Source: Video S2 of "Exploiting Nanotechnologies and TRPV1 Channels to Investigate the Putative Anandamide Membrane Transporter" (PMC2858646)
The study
The authors ask whether the lipid anandamide needs a membrane transporter to enter cells. They use TRPV1, a calcium channel that anandamide activates from inside the cell, as a sensor of entry, and compare free anandamide with anandamide packed in poly-ε-caprolactone nanoparticles.

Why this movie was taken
To follow the surface shape of a living HEK-293 cell overexpressing human TRPV1, given 1 µM anandamide with OMDM-1 (5 µM), an anandamide uptake inhibitor, in serum-free medium at about 24 °C. Unsure: the caption says anandamide, but the frames are labelled "Nano ANANDAMIDE", the nanoparticle form, which matches the caption of Video S4. Single panel, label-free digital holographic phase microscopy (532 nm laser). Colours code light phase (optical path length), which depends on both thickness and refractive index; no colour key or scale bar is given. The printed clock runs from 0 to 2245 s.

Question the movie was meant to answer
Does the cell's outline or phase map change during the recording, and if so when and where?

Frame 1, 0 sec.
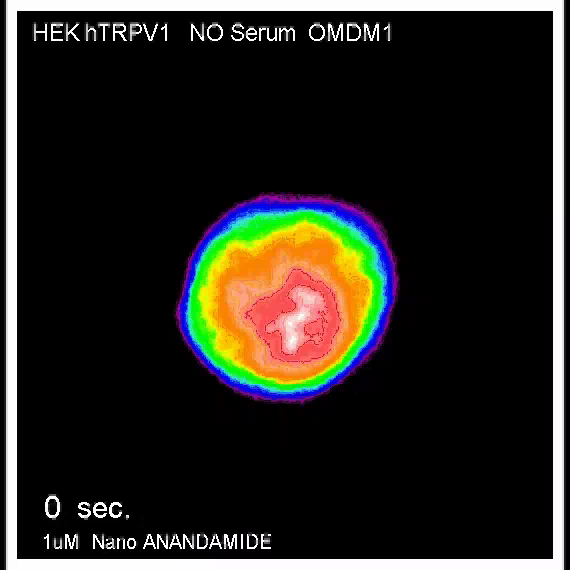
This is a single HEK-293 cell, a human kidney-derived line, made to overexpress human TRPV1. This cation channel sits in the plasma membrane, and anandamide opens it by binding a site reached from the cytoplasmic side, so calcium entry reports that the lipid has got inside. In other work, sustained TRPV1 opening loads cells with calcium and sodium and can cause swelling, blebbing or rounding. OMDM-1 should hinder uptake of free anandamide if a transporter-like step is needed; nanoparticles might bypass that step. Without serum, there is little albumin to bind the lipid outside. The frame labels the drug as the nanoparticle form while the caption says free anandamide, so any response must be read with that doubt.

At time zero the cell is compact and intact, with a smooth, nearly circular outline and no visible blebs or long processes. Optical path rises steeply from the rim to an off-centre, irregular peak, assuming the innermost level is the highest. That peak probably marks the thick, dense region around the nucleus, though phase cannot separate thickness from refractive index. The rounded form suggests weak spreading, but one frame cannot show whether it is the cell's resting shape or an early response.

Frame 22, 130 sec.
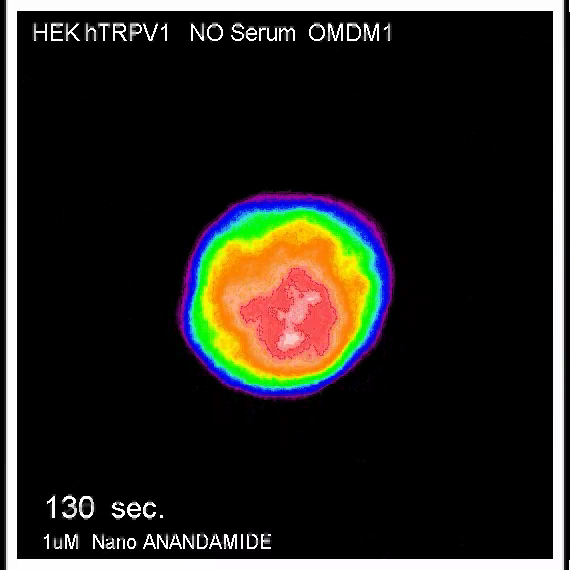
The cell holds its volume and shape through the first two minutes, with no blebbing, swelling or retraction. Its rounded outline keeps nearly the same extent, and the steep rim stays continuous, so the membrane and its underlying actin cortex are probably still well coupled.

Only the central peak varies. Its highest levels weaken within the first 25 s, partly recover near 88 s and are lower again at 130 s. Because this comes and goes, it is better read as small movements of organelles or nucleus, or as phase noise near a level boundary, than as a steady loss of thickness or density.

In other work, agonists can raise calcium through TRPV1 within seconds to minutes, but shape often changes later. A quiet outline therefore cannot tell us whether OMDM-1 is limiting entry, nanoparticles are releasing anandamide slowly, or channels have opened without yet disturbing the cortex. The persistence of the rounded form suggests it was the cell's state at the start of recording.

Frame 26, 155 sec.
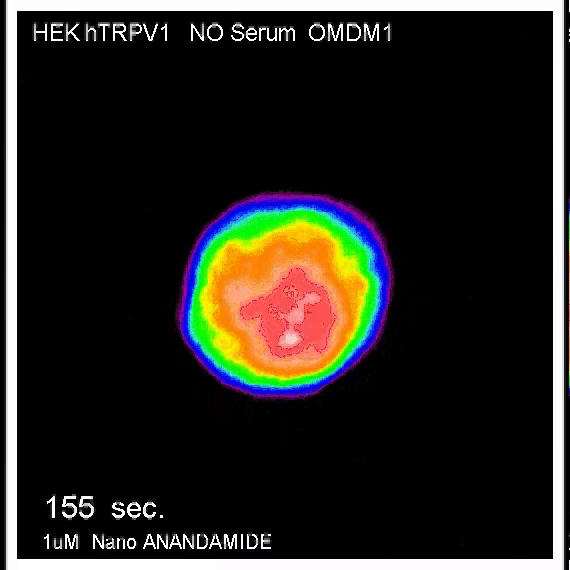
The cell remains in the same state, with no sign that TRPV1 opening, if it has occurred, has disturbed its volume or cortex by 155 s. Its outline keeps the same extent and shape, and the steep rim stays unbroken, so there is no measurable swelling, shrinkage or blebbing.

The thick or dense central region also stays put. Its two highest spots hold their positions while the bridge between them narrows near 143 s and widens again by 150 s. This reversal within seconds, without displacement, suggests a stable structure whose phase hovers near a level boundary, and makes a real shift of the nucleus less likely than the earlier note allowed. The spots could be dense nuclear or perinuclear material, but phase alone cannot identify them.

The lack of response still does not separate blocked entry or slow release from channel opening that leaves cell shape unchanged.

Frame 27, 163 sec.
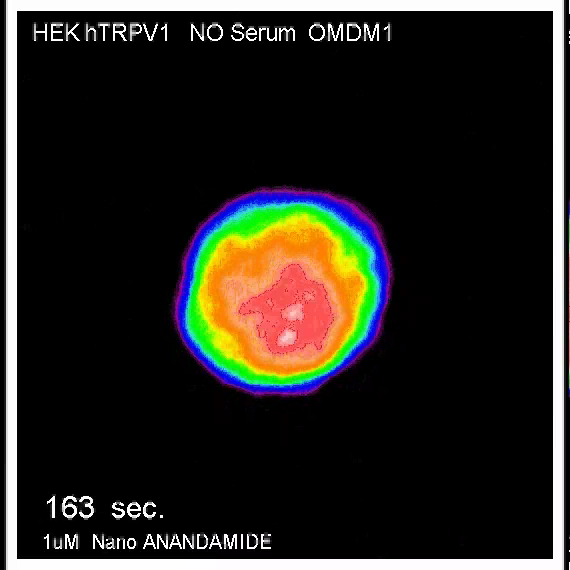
The cell still shows no shape response at 163 s. Its outline and internal phase pattern shift together by only a percent or two of the cell's diameter, with no bleb or local retraction. Because the rim, shoulder and central peak keep their arrangement, this looks like slight drift of the whole cell or the sample rather than cortical contraction or directed movement. Any difference in diameter is too small to call swelling.

Within the thick or dense central region, the bridge between the two highest spots has broken again and a smaller neighbouring patch has faded, while both main spots persist. This repeats the earlier narrowing and widening, supporting a stable structure hovering near a level boundary, although small organelle movements could contribute. The membrane and cortex are therefore probably still mechanically intact, which leaves open whether anandamide has entered or TRPV1 has opened.

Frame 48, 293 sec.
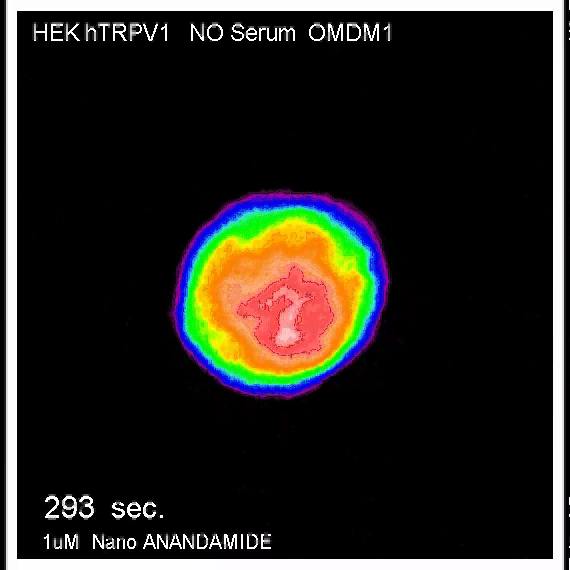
The cell keeps its volume and cortical integrity to almost five minutes. Its outline has the same diameter within about one percent, the rim is unbroken and no bleb appears, so any TRPV1 current has not yet caused swelling or contraction. The whole cell has shifted slightly again, carrying its internal pattern with it.

The thick or dense central region does change modestly. Its two high spots rejoin by 175 s and stay linked as a ridge, which thins almost to breaking near 215 s, is strongest around 250 s and is thinner again by 293 s. The rim looks slightly narrower at the weak point and wider at the strong one, so part of this swing is probably a phase offset across the field. The link has nevertheless lasted about two minutes, longer than the earlier brief flickers, so slow rearrangement of organelles or the nucleus becomes more plausible. With no change in outline, this is weak evidence for a drug response, and it does not show whether anandamide has entered.

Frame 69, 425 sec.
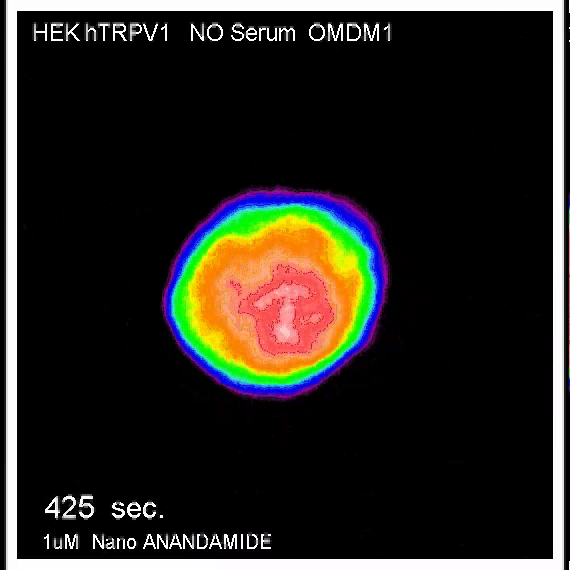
The cell makes its first sustained change in outline between about 313 and 425 s, slowly pushing outward along the flank farther from its dense centre. That flank advances a few percent of the cell's diameter while the opposite edge stays put, so this is not whole-cell drift. Inner phase levels move outward there too, suggesting that cytoplasm shifts with the membrane and making a simple edge-detection effect less likely.

The gradual, smooth, one-sided advance fits weak spreading or local relaxation of the actin cortex better than blebbing or uniform osmotic swelling, though phase cannot measure volume. Slow TRPV1-driven calcium entry could soften the cortex, but ordinary cell movement could do the same, and no untreated control is shown.

In the dense region, the ridge changes from a hook to a T and a small side patch, clear by 380 s, persists to 425 s. This supports slow internal rearrangement, while the peak's intensity still fluctuates.

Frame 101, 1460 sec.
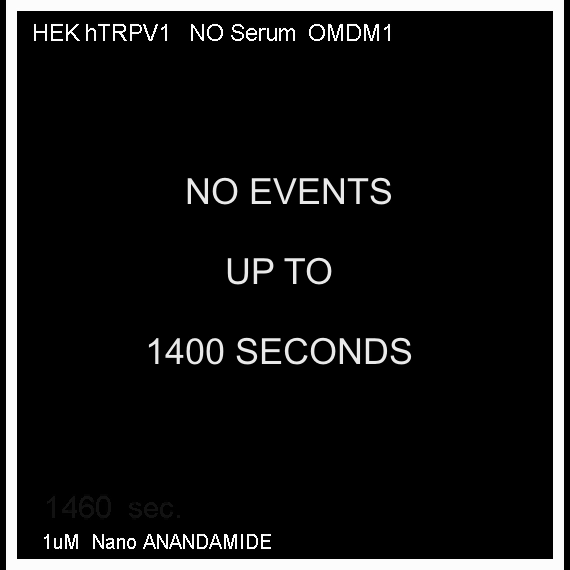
The cell keeps its outline and cortical integrity to 493 s, the last moment it can be seen before a gap of about 16 minutes. The flank that had pushed outward moves only about 1% further while the opposite edge comes in by a similar amount and the dense centre shifts with them. The cell's width is therefore unchanged, so this is a small shift of the whole cell and the flank's own advance has stopped. No bleb or retraction appears, and the high spots and side patch persist.

The authors' card then states "no events up to 1400 seconds". This is their summary, without a stated criterion, and small or reversible changes could have gone unshown. The earlier flank advance now looks more like a modest, self-limiting adjustment than the start of a progressive drug response.

If the card is right, the cell tolerated more than 20 minutes of treatment without an overt shape response. In the companion recordings, one cell given nanoparticle anandamide alone put out lobes within about 40 s, and cells given free anandamide alone did so within about 150 s. The long quiet period therefore fits OMDM-1 limiting free anandamide entry better than slow nanoparticle release, but a less responsive cell or weak TRPV1 activity could look the same.

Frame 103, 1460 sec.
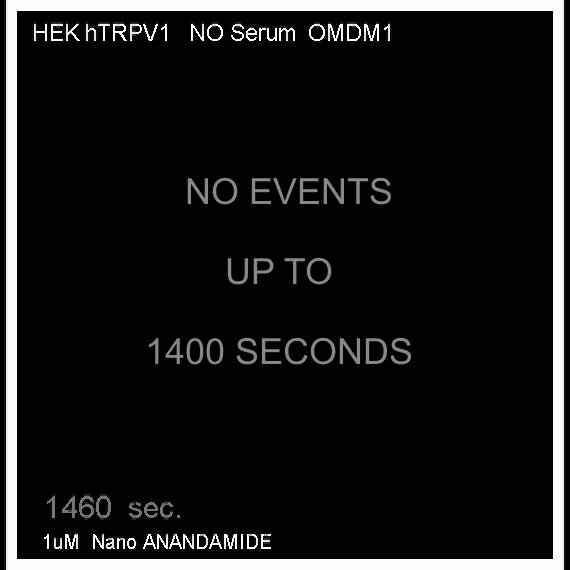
The cell cannot be seen here, so these frames add no evidence about its shape, its cortex or TRPV1 activity. The authors' card is fading while the 1460 s clock appears, and the fade is an edit rather than a cell response.

The cell's state is therefore known directly only up to 493 s. The card's "no events" covers it to 1400 s, and the minute from 1400 to 1460 s is neither shown nor described. When the cell returns, any difference from 493 s could have built up slowly over 16 minutes or arisen quickly in that last minute, so a change in outline alone would not date its onset. Resuming the film here probably means the authors saw something later worth showing. A late shape change would suggest slow or delayed action, but could also reflect long exposure to serum-free medium at about 24 °C.

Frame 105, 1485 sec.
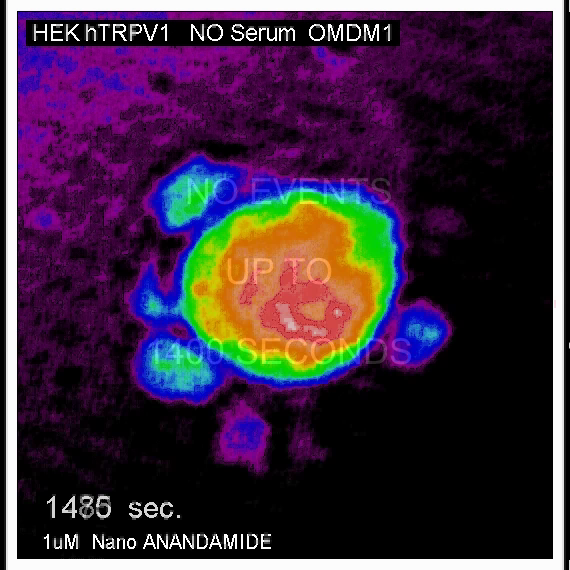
The cell has now changed shape: several rounded lobes ring its body, most likely blebs, where membrane has come away from the actin cortex and internal pressure has pushed cytoplasm into it. Three lobes lie along one flank and one on the opposite side. Their optical path is far lower than the body's, as expected of thin, organelle-poor pockets. A fainter patch beyond the lower edge looks separate; it could be shed membrane, debris or settled nanoparticle clumps, and the uneven background makes it less certain.

The body stays compact and steep-sided, and its dense region still sits off-centre with a side patch, so general collapse is not evident. All the lobes are already present in the first visible image, while the clock is still turning over from 1460 to 1485 s. Their growth was not seen; if the card is right, they formed between 1400 s and about 1485 s, possibly before 1460 s.

Delayed TRPV1-driven calcium entry could weaken the cortex and raise contractility. Companion cells given anandamide without OMDM-1 formed similar lobes within one to three minutes, which makes a drug response more plausible, but serum-free stress over 24 minutes could also cause blebbing and no untreated cell is shown. The earlier apparent tolerance did not last.

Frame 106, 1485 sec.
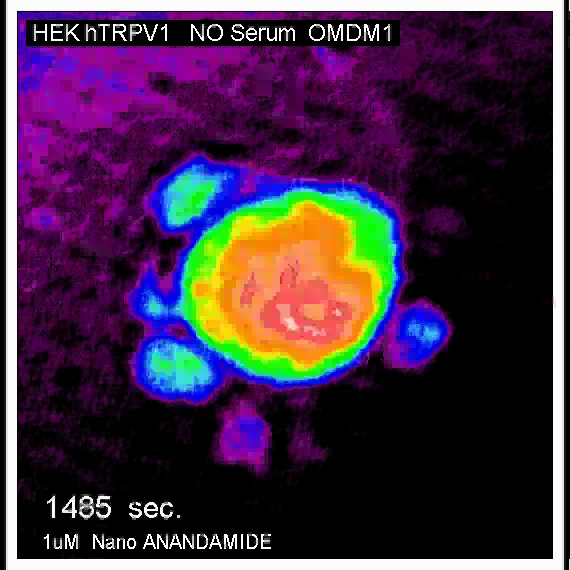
The cell does not measurably change here: the clock stays at 1485 s, and the shifts in phase level come from the fade-in finishing. The body's outline and all four lobes keep their positions, which confirms that the lobes belong to the scene and are not remnants of the authors' card.

The clearer view helps with how the lobes relate to the cell. The middle lobe on the crowded flank joins the body through a narrow neck, and its two neighbours meet the body's low-phase margin, which supports blebs still attached to the cell. The lobe on the opposite side has a weaker connection, so it could be a bleb on a thin neck or a detached vesicle. The two largest lobes reach optical paths similar to the body's outer shoulder, so they probably contain real cytoplasm rather than being empty membrane folds.

The dense region persists around a lower-phase pocket. Whether the blebs are growing, stable or retracting cannot yet be judged, nor can TRPV1's part in them.

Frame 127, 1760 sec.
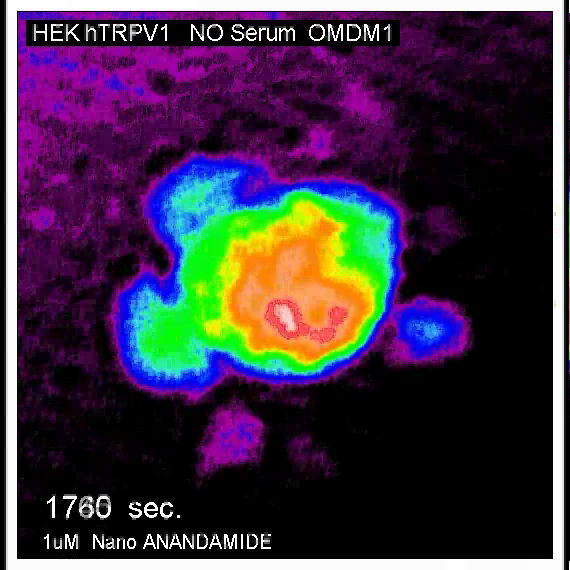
The cell's lobes are merging and its cytoplasm appears to be spreading into them. The two lower lobes on the crowded flank have joined by 1535 s. The merged lobe broadens its link with the body by 1635 s, then keeps gaining optical path to 1760 s. The upper lobe's junction also widens, but its own peak falls, so it flattens as it spreads. The lobe on the opposite side lengthens outward by about a tenth of the body's diameter and gains about a third in area, with its connection still unclear.

Meanwhile the body's high-phase plateau loses about a quarter of its area, with its edge retreating about three times as far on the lobed flank as on the other. A uniform phase offset cannot explain a falling body beside a rising lobe. Cytoplasm has probably flowed outward, thinning the body, although water entry diluting it could contribute.

Growth over minutes without retraction differs from the companion cell given nanoparticle anandamide alone, whose flank lobes appeared and were withdrawn within about 100 s, but resembles the companion cells given free anandamide, whose lobes lasted many minutes. My bleb reading is therefore less secure: persistent blebs with poor cortex repair, perhaps calcium-driven, or slow spreading of the cell edge both fit.

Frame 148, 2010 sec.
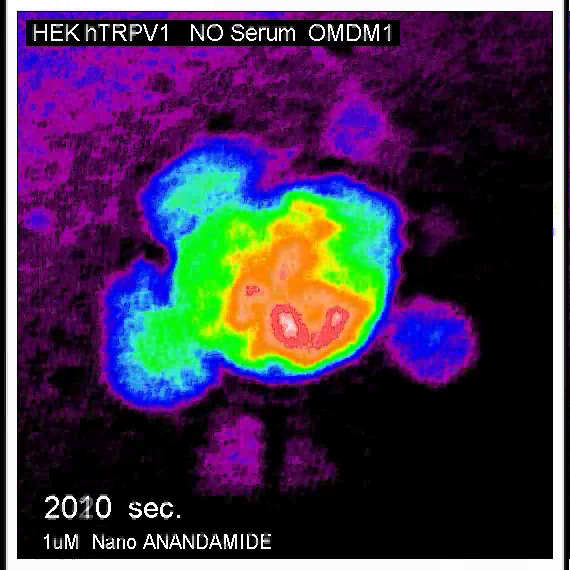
The cell's lobes keep enlarging, and those on the crowded flank stay filled as they grow. The merged lobe gains about 40% in area and advances by about 5% of the body's diameter while keeping nearly the same optical path, and the upper lobe advances by about 8% with its moderately thick part expanding. Neither retracts, so cytoplasm or fluid is probably still entering both. Only the lobe on the opposite side thins: it grows by about 40% and changes from elongated to nearly circular, mostly between 1785 and 1910 s, while its peak falls.

That rounding fits a membrane pocket inflated by pressure or water entry, rather than a crawling edge. It strengthens the persistent-bleb reading there; the flank lobes could still be spreading. Prolonged TRPV1-driven ion entry could draw in water and weaken the cortex, but serum-free stress could too.

The body's far edge stays fixed. Its plateau shrinks by about a tenth to 1885 s and then recovers most of that, while its two dense spots strengthen. A small phase offset may contribute, so continued outflow from the plateau is not shown. The patch beyond the lower edge widens abruptly near 2000 s, and another emerging beyond the upper edge has no visible connection; both remain unidentified.

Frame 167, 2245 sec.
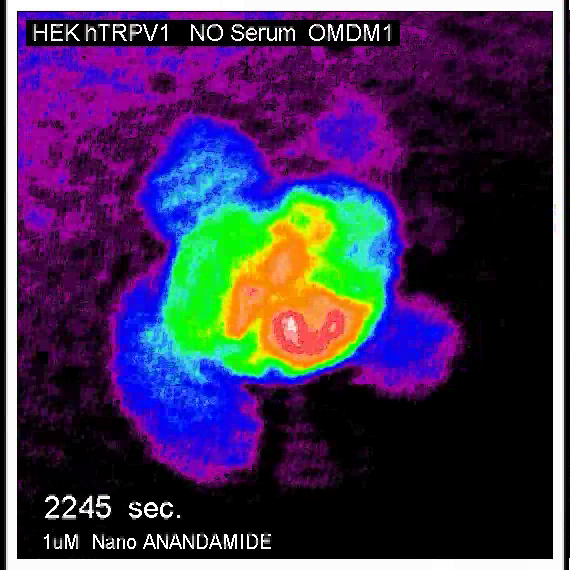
The cell's merged lobe abruptly takes over the space of the patch beyond its lower edge, most likely by fusing with it. The lobe thins to 2135 s; then, by the next image at 2160 s, its tip lies more than a third of the body's diameter beyond its old outline and the separate patch is gone. The patch's space gains optical path as the lobe's peak drops further, and the lobe's outer margin draws in by about 8% of the body's diameter by 2235 s, as if the same cytoplasm now fills a longer pocket. By 2245 s its outline has relaxed into a smooth crescent. A change within 25 s favours coalescing or newly inflating blebs over a crawling edge, so the patch I called separate was probably a membrane pocket, though the lobe may simply have spread over debris.

The opposite lobe joins the body at its own phase level from about 2060 s, which supports continuity with the cell. It stays round to 2185 s, then flattens along the body with a broad junction. The upper lobe lengthens by about a tenth of the body's diameter.

The body's far edge holds and its dense spots join. Its plateau barely changes to 2210 s; the later drop appears at every level and is probably a phase offset. Cortical failure therefore probably remains local to the lobes but is worsening there; without controls, TRPV1's role remains a guess.

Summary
TRPV1 is a cation channel that anandamide opens from the cytoplasmic side, so calcium entry reports that the lipid has got in. Cell shape is a later, indirect readout: calcium, sodium and water entry could weaken the actin cortex and let pressure push membrane outward. This rounded HEK-293 cell kept its outline to about 313 s, then one flank advanced by a few percent of the cell's diameter by 425 s and stopped, apart from a small whole-cell shift to 493 s. The cell was then not shown, and the authors' card reports no events up to 1400 s.

In the first image after the gap, as the clock turned from 1460 to 1485 s, rounded, low-phase lobes ringed the body. Two had merged by 1535 s, and the body's high-phase plateau lost about a quarter of its area by 1760 s, so cytoplasm probably moved outward. The flank lobes then grew without thinning to 2010 s. Between 2135 and 2160 s the merged lobe abruptly took over the space of a neighbouring patch. By 2245 s broad lobes flanked a body that kept a compact dense region. No lobe was withdrawn, although margins shifted late on, which fits persistent blebbing with failing cortex repair; slow spreading remains possible.

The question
Yes, the outline and phase map both change, and the movie answers this partly. The early change is small: the flank farther from the dense centre advances between 313 and 425 s. The major change is visible from the return of the image at 1460 to 1485 s, with three lobes on one flank and one opposite, and it progresses to 2245 s as lobes merge and enlarge. The plateau shrinks mainly before 1885 s. The 0, 163, 1485 and 2245 s frames show the contrast.

Onset is unclear, because the gap after 493 s is unseen apart from the card. Early frames also have a blank background and later ones do not, so masking could have hidden faint or separate structures. In the companion movies, lobes appear within about 40 s with nanoparticle anandamide, within about 150 s with free anandamide, and near 240 s with nanoparticles plus OMDM-1. This cell's far longer delay fits OMDM-1 slowing free anandamide, as the caption says, rather than the nanoparticle label. These are single fields with no untreated cell and no calcium signal, so cause is not established.

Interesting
The lobes persist for over 12 minutes without being withdrawn, whereas the flank lobes of the cell given nanoparticles alone came and went within about 100 s. The cells given free anandamide alone also kept their lobes for many minutes. The cortex may fail to reassemble beneath the membrane, perhaps because of calcium overload. I am moderately sure of the persistence and unsure of the cause. Imaging labelled actin and calcium, with a TRPV1 blocker, calcium-free medium and cells lacking TRPV1, would test this.

The dense region persists, and its spots strengthen between 1885 and 2010 s after the surrounding plateau has shrunk. Cytoplasm may leave while the nucleus or organelles stay anchored or compact, though a small phase offset may add to the change. I am fairly sure the dense region persists but not of what the spots are. Nuclear and organelle dyes, with a second method separating thickness from refractive index, could resolve it.

The merged lobe's tip jumps by more than a third of the body's diameter within 25 s as the neighbouring patch disappears, while the lobe's own peak falls and its outer margin draws in. This could be bleb fusion, new inflation or spreading over debris; I favour fusion with low to moderate confidence. Faster imaging with a membrane dye and fluorescent nanoparticles would distinguish these.

